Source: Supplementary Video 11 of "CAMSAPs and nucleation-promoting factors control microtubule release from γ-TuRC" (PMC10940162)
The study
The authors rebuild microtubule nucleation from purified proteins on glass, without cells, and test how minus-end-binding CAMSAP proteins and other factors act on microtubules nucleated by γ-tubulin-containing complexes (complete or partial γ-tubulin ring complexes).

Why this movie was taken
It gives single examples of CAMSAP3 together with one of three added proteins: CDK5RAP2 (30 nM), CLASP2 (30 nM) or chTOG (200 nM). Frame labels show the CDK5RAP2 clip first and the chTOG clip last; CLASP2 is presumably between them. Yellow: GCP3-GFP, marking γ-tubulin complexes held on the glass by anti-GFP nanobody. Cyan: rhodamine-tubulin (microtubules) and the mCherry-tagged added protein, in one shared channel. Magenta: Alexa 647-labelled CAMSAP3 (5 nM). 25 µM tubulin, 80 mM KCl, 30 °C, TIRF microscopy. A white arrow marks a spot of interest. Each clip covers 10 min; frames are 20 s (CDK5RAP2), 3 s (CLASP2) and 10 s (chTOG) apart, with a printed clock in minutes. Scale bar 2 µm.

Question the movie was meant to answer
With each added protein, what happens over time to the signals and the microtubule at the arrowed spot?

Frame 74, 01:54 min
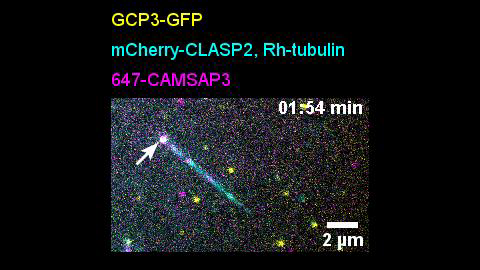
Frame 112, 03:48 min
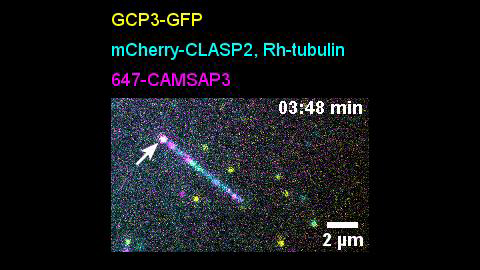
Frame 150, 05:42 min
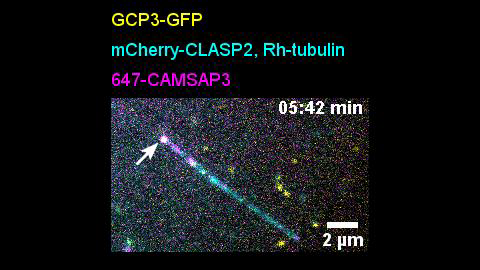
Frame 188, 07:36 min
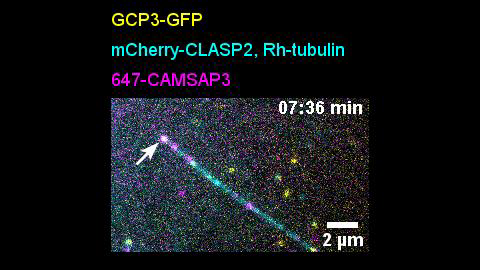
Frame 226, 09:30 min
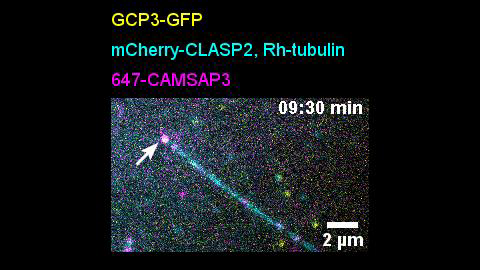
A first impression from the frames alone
CAMSAP3 occupies a template-held minus end for almost ten minutes without release or outgrowth. Seen: CAMSAP3 is at the complex by 0:06 and remains to 10:00 while the microtubule stays attached, survives a large plus-end loss and shows no lattice behind GCP3. Established: CAMSAPs favour free minus ends, and a complete ring should cap the end. Inference: the ring may be partial or imperfectly closed, giving CAMSAP3 a binding site without enough access for displacement. CLASP2 could stabilise this joint state, but one example cannot show that.

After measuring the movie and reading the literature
CAMSAP3 stays on an anchored microtubule without release
In this clip the minus-end protein CAMSAP3 sits for almost ten minutes on the end of one microtubule still held by its nucleating complex and never pries it off, an outcome the authors chose the clip to show and counted themselves.

A γ-tubulin complex on the glass can nucleate a microtubule and keep hold of its minus end. CAMSAP3 normally recognises free minus ends. The reader noticed that in the CLASP2 clip CAMSAP3 sits at a held end for nearly ten minutes without freeing the microtubule or growing behind the complex. For this one microtubule, that is right.

What the movie cannot test comes first: the structure of the interface, whether this ring is complete, and whether CLASP2 matters.

CAMSAP3 rises within nine seconds and stays above blank glass in 199 of 199 remaining frames, within half a pixel of GCP3. Its profile behind the complex does not lengthen, although an extension below about 0.3 µm would be hidden. The microtubule stays attached through a plus-end loss of about 4 µm. Eight of eight isolated complexes without a microtubule lack CAMSAP3; a ninth, at the frame edge beside a CAMSAP3 patch, is ambiguous.

Some measurements limit the reading. No lattice is visible until 0:24, when 2-3 µm appears in one frame, probably swinging down into view. The spot is clipped. CAMSAP3 also stays for over six minutes at two fixed sites along the same lattice, so long residence is not unique to the minus end.

The state is not special to CLASP2. Video 5, without it, does the same, while Video 10, with it, shows CAMSAP3 outgrowth, as does Video 7. Thus 1 of 3 other CAMSAP3 movies repeats it, all chosen by the authors.

The best explanation is that the complex holds the end imperfectly, leaving protofilaments open to CAMSAP3, and that elongation did not begin. This is inferred. A partial ring is not required by the evidence: the paper found no preference for dim complexes, with admittedly poor counting. CLASP2 stabilisation is disfavoured, since about 46% of bound ends grow with CLASP2 and 40% in control.

The source paper already reports this. Fig. 5d right shows the same event, captioned binding without release, and Fig. 5g counts how many bound ends grow. Extended Data Fig. 3e shows a control kymograph, and Fig. 8f draws the incomplete attachment. Independently, CAMSAP2 was found on γ-TuRC-capped ends with a partially closed ring (PMC11099078).

Little is left as new. The wait exceeds the reported 50-350 s delays, but two selected clips cannot establish a separate stable class.

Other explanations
1. A partial ring specifically. For: the preparation contains partial complexes. Against: the paper found no preference of CAMSAP3 binding or release for dim complexes (Fig. 3k, Fig. 6), and this spot is mid-range in GCP3. The paper calls its GFP counting on nanobody unreliable, so this is weak. 0.2.

2. CLASP2 stabilises the joint state. For: CLASP2 is present. Against: the state occurs without it in Video 5, and growth is not rarer with CLASP2 (46% against 40%). One clip each cannot compare residence times. 0.05.

3. CAMSAP3 stuck to glass next to the complex. For: a lone glass spot exists, and static spots lie along the lattice. Against: the glass spot is above threshold in 68% of frames and fully switches off, the end in 100%; offset under 0.03 µm. 0.08.

4. CAMSAP3 bound to the complex before any microtubule. For: signal precedes visible lattice by about 18 s, and the edge complex is ambiguous. Against: 2-3 µm appearing in one frame cannot be growth at about 2.4 µm/min, so the microtubule was probably already there, out of the evanescent field (inference); 8 of 8 isolated complexes are clean. 0.1.

5. Slow release cut off by the clip's end. The wait, over 590 s, exceeds the reported 50-350 s delays, but later release cannot be excluded. Cannot tell.

6. Crosstalk or clipping producing magenta: rejected by brighter GCP3 spots lacking it.

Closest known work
PMC10940162 (opened; source): the same event shown, counted and explained the same way; only the residence time of non-releasing CAMSAP3 is not plotted in what I viewed.

PMC11099078 (opened): nearest independent result. CAMSAP2 prefers γ-TuRC-capped minus ends; cryo-EM shows a partially closed ring and misaligned protofilaments. Same: a CAMSAP on a still-capped end. Differs: CAMSAP2, purified Xenopus-extract microtubules, no ten-minute residence in the passages read.

PMC9930161 (opened): γ-TuRC stays on nucleated microtubules for tens of minutes; passages read concern capping, not CAMSAP.

PMC6868217 (abstract only): CAMSAP CKK domains and minus-end tubulin conformation.

Left as new: only per-frame numbers for a published example.

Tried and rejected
Crosstalk, glass sticking and generic binding to the complex were tested and disfavoured. Slow intensity trends were not interpreted because pixels clip. The automatic tip trace failed on lattice gaps, so the kymograph and line profiles were used. The first Video 5 aperture hit the printed arrow and was discarded for a check. The extension measure in Video 10 was contaminated by the printed arrow; only the area rise (about 150 to 740 px) and pictures are used. In a check, listed spots with equal Y and M are printed arrow and scale bar. My earlier wording that all controls were as bright as the arrowed complex was wrong; five of eight are.

